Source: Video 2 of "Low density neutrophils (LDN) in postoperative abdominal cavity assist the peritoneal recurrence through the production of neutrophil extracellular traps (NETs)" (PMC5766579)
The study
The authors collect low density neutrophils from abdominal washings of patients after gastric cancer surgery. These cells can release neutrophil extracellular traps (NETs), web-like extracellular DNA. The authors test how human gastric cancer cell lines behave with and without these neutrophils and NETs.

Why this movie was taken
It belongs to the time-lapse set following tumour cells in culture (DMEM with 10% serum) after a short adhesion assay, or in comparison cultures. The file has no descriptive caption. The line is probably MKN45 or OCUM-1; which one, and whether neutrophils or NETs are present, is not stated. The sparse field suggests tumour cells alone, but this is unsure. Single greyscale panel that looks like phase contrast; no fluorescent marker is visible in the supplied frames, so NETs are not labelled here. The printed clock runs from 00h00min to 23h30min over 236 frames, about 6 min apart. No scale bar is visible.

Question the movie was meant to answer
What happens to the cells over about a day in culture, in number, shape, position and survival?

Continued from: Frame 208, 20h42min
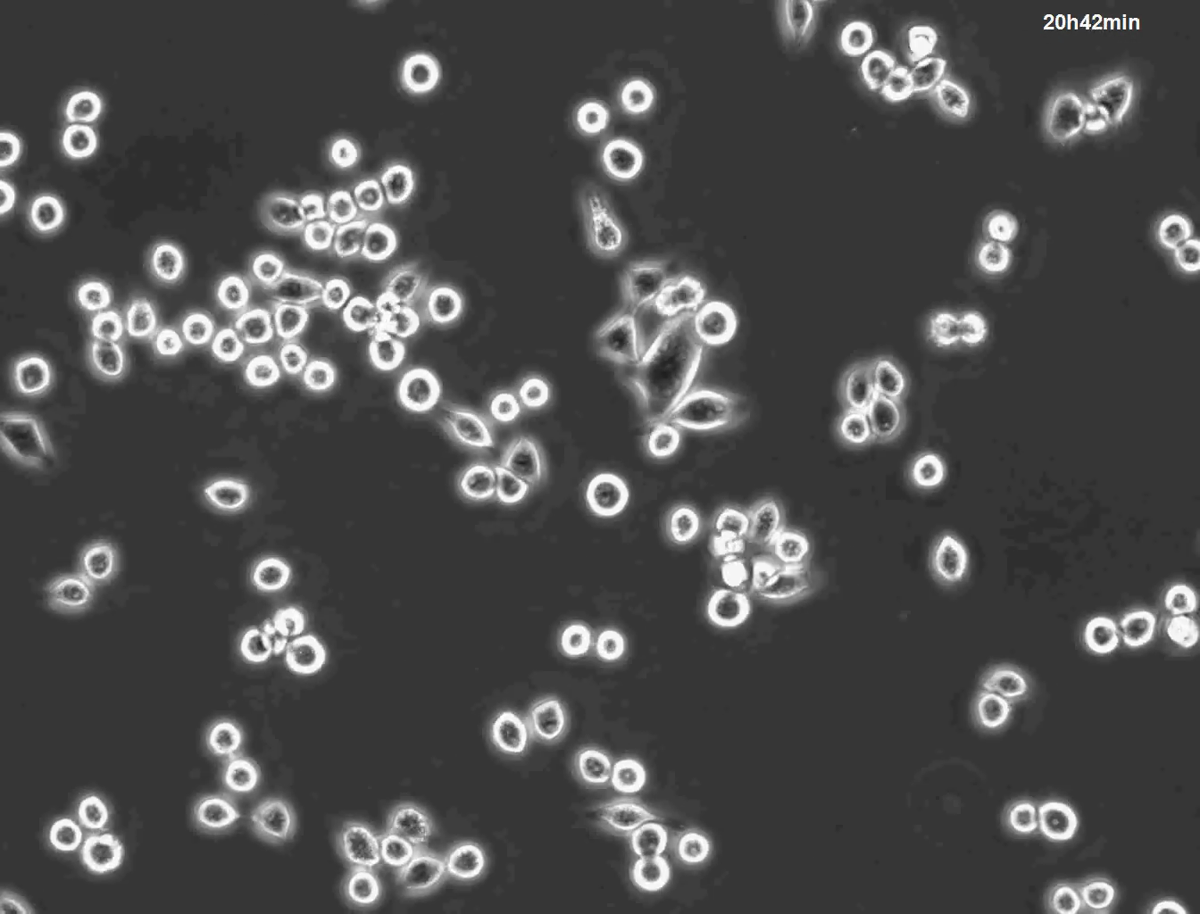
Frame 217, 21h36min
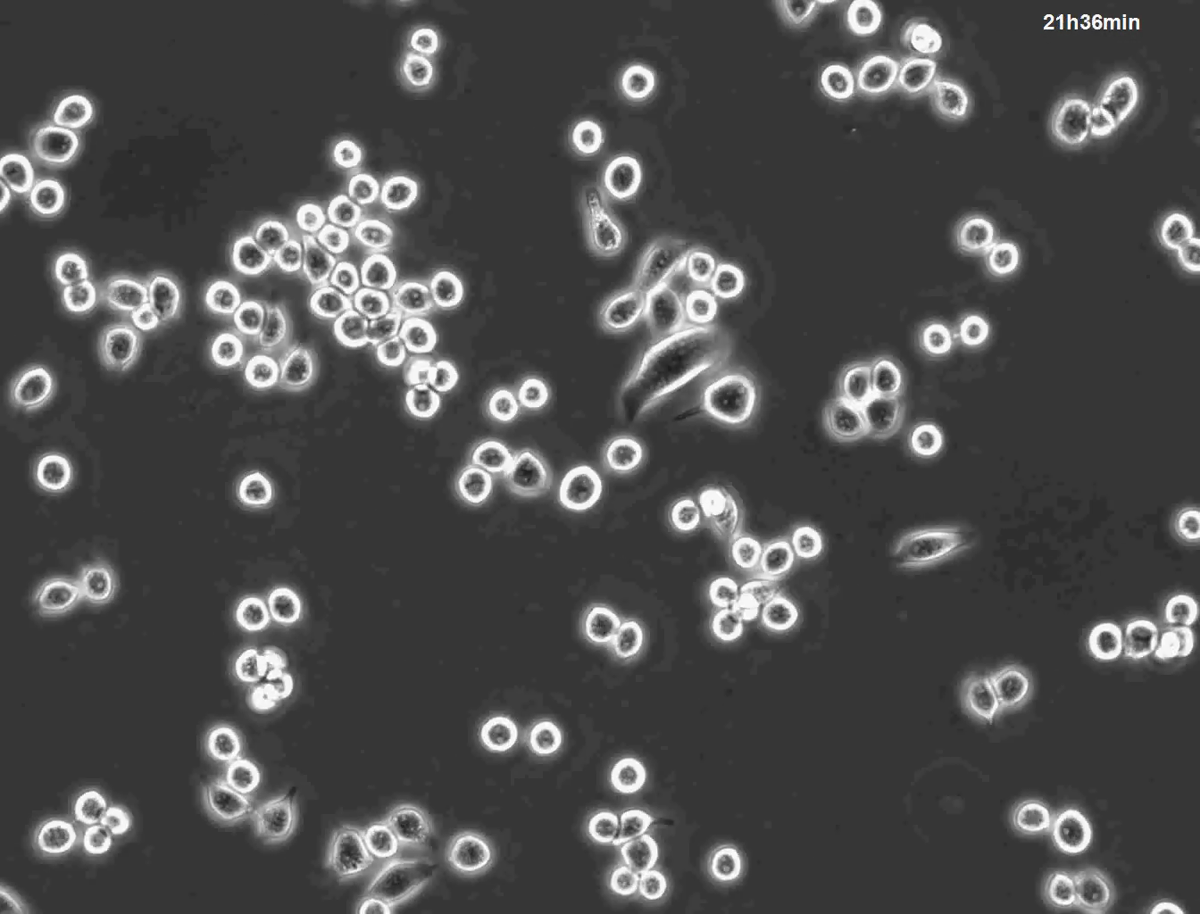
The tumour cells sustain the division burst, raising the visible count from about 135 to about 144. At least eight cells complete division. The large spheres at the upper left-centre and below the upper-left aggregate each give two daughters by 21h00. In the central group the lumpy cell and the large sphere touching it divide within about ten minutes of each other, leaving four small cells at 20h54. The lower cell of the bottom-centre group follows by 21h12. Spheres in two lower-left groups and the centre-right cluster turn waisted or lumpy at 21h12, then become daughters by about 21h24. Proliferation clearly outpaces any loss.

The aggregate's two parts rejoin into a nearly continuous patch by 21h12, so their separation was temporary. Its lumpy bright body resolves into smooth cells. New daughters below it meet a retracted former spindle, again enlarging clusters by encounter.

A left-edge spindle rounds without dividing, and a central-group cell contracts onto one trailing tip, probably by actomyosin pull. Conversely, a lone right-hand cell rounds, then re-extends into a spindle. Bright bodies at the upper right and right edge persist, so death remains possible there.

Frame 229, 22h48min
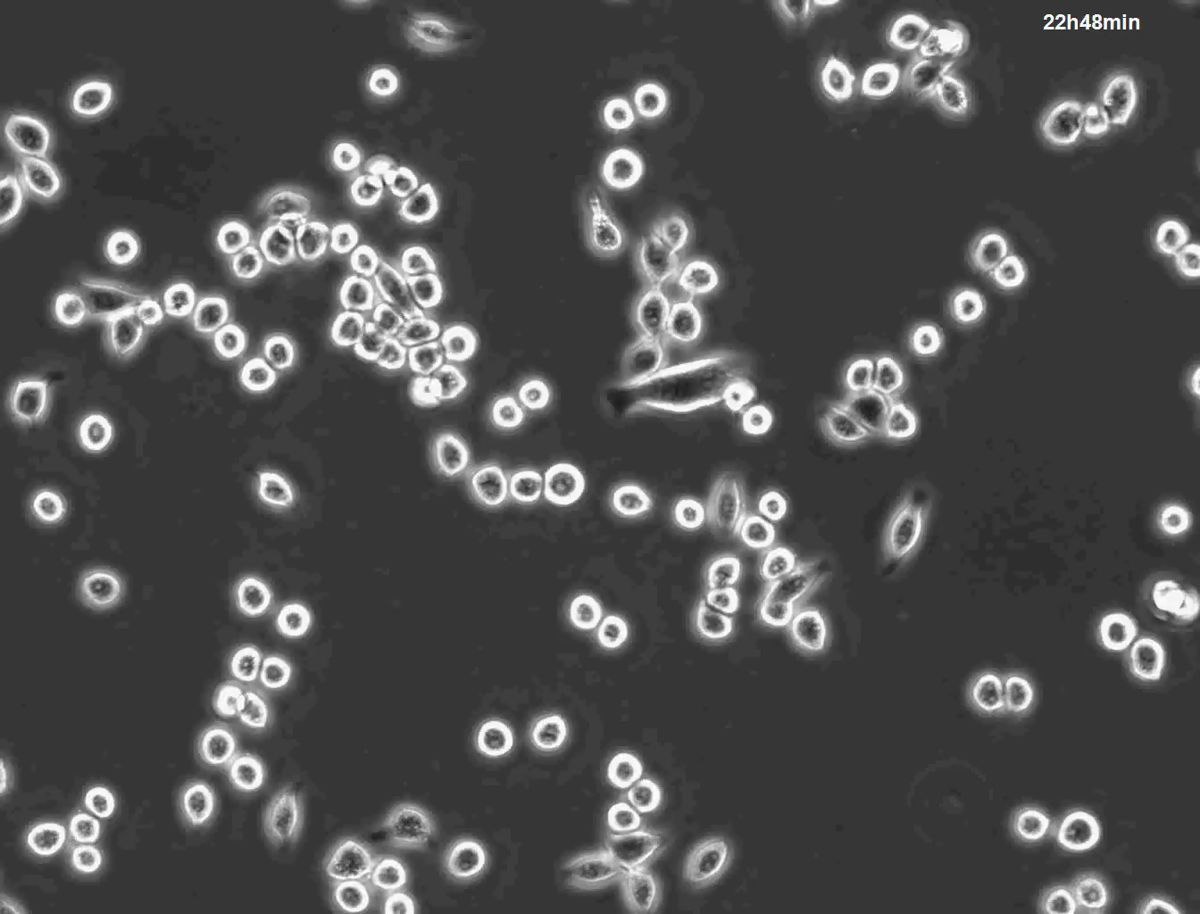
The tumour cells shift from multiplying to regripping and regrouping: the count rises only from about 144 to 148, and I can confirm one division. It is an informative one. The large cell beside the broad central cell withdraws its dark tip by 21h42, becomes a bright sphere by about 22h12, is elongated at 22h36 and is two small daughters by 22h48, so a partly spread cell gives up its last grip about an hour before cytokinesis.

Spreading increases in places. An upper-left cell becomes a spindle by 22h12, and bottom-centre cells elongate too; all hold to 22h48, though earlier spindles did not last. The lone right-hand spindle rounds at 22h00, then re-extends along a new axis, suggesting that it rebuilds its polarity.

The upper-left aggregate breaks up again: its left side becomes a chain joining the left-hand group, while its upper cells separate. Bright lower-left and centre-right bodies resolve into intact cells, favouring stacking. Those at the upper right and right edge persist, so death remains possible there.

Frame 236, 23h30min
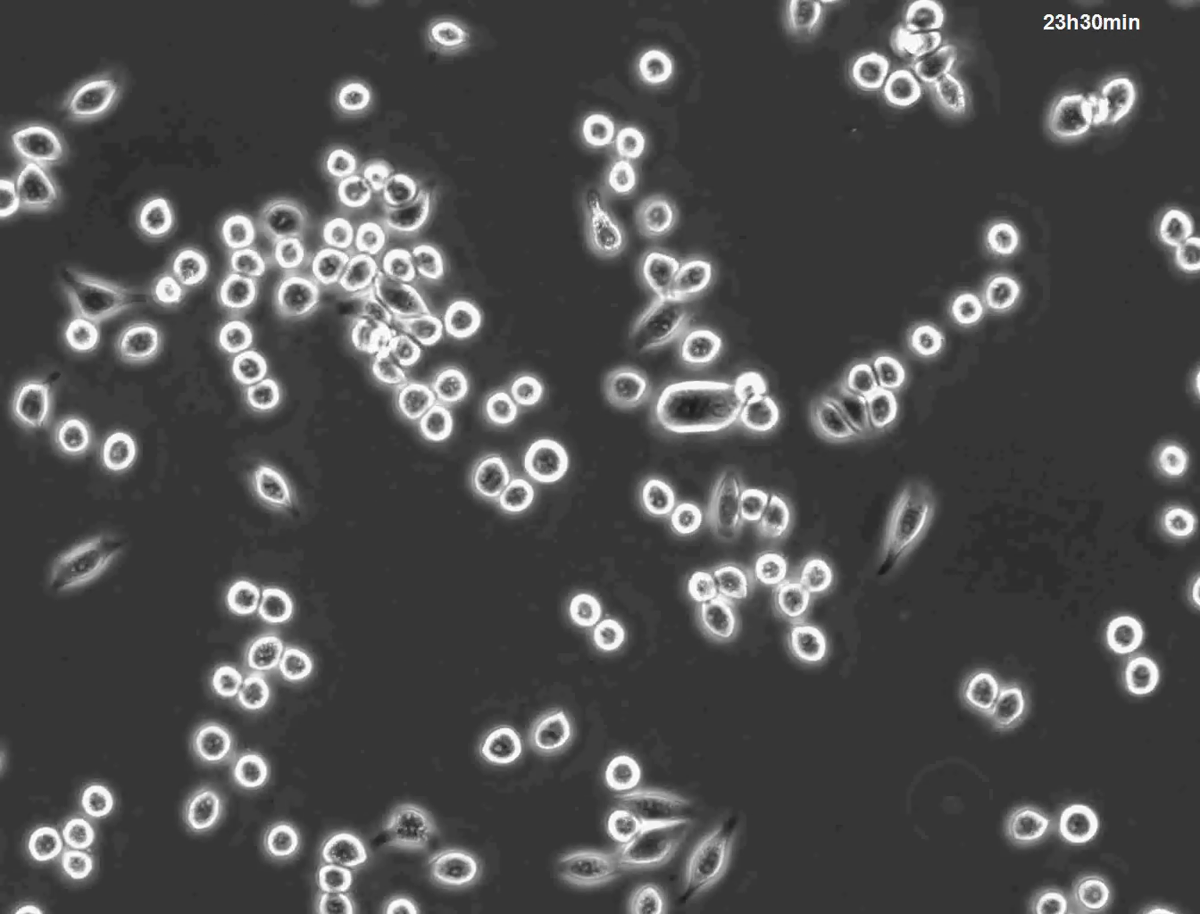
The tumour cells end the day still proliferating and still gripping the surface only reversibly. About 149 cells are visible against 148 before, and roughly 70 at the start; division explains much of that doubling, though edge traffic blurs the count. The large sphere in the upper-centre group divides, waisted at 23h06 and two smaller daughters by 23h12.

Spreading and release continue together. A round left-hand cell lengthens from 23h00 into a dark-tipped spindle, and the bottom-centre cells stretch further, probably by actin-driven protrusion with new adhesions at the tips. The lower-left spindle instead rounds by 23h18 without dividing. The broad central cell withdraws its pointed end between 23h12 and 23h18 and becomes a bright, blunt capsule; ordinary contraction or early mitotic rounding would both fit.

Clusters still regroup, and bright bodies in the upper-left and lower-left groups resolve into intact cells, again favouring stacking. The right-edge body leaves view unresolved, and the upper-right one persists, so limited death cannot be excluded.

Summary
The tumour cells proliferate while holding the surface loosely. At 00h00 about 70 are visible, mostly tall spheres with a few spindles. Integrin adhesion and actin protrusion probably drive spreading, and actomyosin pull probably breaks young adhesions, because most spindles round up again within tens of minutes to hours. Many do so without dividing (15h18, for example), but others are entering mitosis: the left-hand spindle that retracts after 04h00 divides by 04h42, and the dark-tipped cell that lets go at 21h42 divides by 22h48. Division recurs throughout: spheres become waisted or lumpy, then two smooth daughters, within about half an hour. It is most frequent from 18h48 to 21h36, when about twenty divisions carry the count from about 124 to 144, and cells divide even when isolated and barely spread. One division seems to fail: the central sphere's daughters, born at 03h42, become a single large cell by 05h54.

Daughters often stay close, while other cells drift or crawl into contact, so the upper-left aggregate grows but repeatedly opens, closes and stacks. By 23h30 about 149 cells are visible, several newly spindle-shaped, but the population remains mostly round. Two small granular cells are exceptions. One in the upper centre holds its place all day, round at first and a granular teardrop from about 05h; another beside the upper-right cluster stays put from about 02h.

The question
The movie answers this partly. Number is clearest: the count roughly doubles between 00h00 and 23h30, a doubling time near 22 h if entry and exit balance, with divisions seen directly (04h18, 12h36, 17h36, 21h24), although edge traffic and stacking blur it. Shape changes reversibly, without lasting conversion to a spread population (14h24 against 15h18). Position changes by local movement and regrouping, but drift and crawling are not separated. Survival looks high, yet no viability marker is present; the upper-right and right-edge bright bodies and the two static granular cells remain uncertain. The study's other two videos contain many much smaller cells, probably neutrophils, and none are seen here, so tumour cells alone are likely. The movie still cannot show any effect of neutrophils or NETs, because unlabelled NETs could be missed and there is no matched comparison.

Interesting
The broad central cell can be followed back to the two daughters that merged by 05h54. It then elongates, spreads from about 10h54 and is a blunt capsule at 23h30, with no division seen. Failed cytokinesis giving one binucleate cell is the simplest reading; engulfment of one daughter by the other could also fit. I am fairly confident that two outlines became one, less so of the cause. In detached human fibroblasts, incomplete abscission can leave binucleate cells (PMC6702736), so weak adhesion might contribute. A nuclear label with a membrane dye would settle the nuclei, and tracking on more adhesive surfaces would test adhesion.

The static teardrop cell shifts by less than about half a cell diameter while its neighbours move and divide. It could be arrested, senescent, or dead but attached; its slow change from sphere to teardrop shows it was active early on. A viability dye, then senescence-associated β-galactosidase staining, would test this.

Barely spread, isolated spheres divide readily (19h36, 19h54, 20h42), so cell-cycle progress may depend little on spreading here. Normal adherent cells need adhesion to pass G1 and finish cytokinesis, a control cancer cells can escape (PMC5058720). Weak or brief adhesion could still supply the signal. Division rates on non-adhesive and adhesive surfaces, with and without integrin or FAK inhibition, would test it.

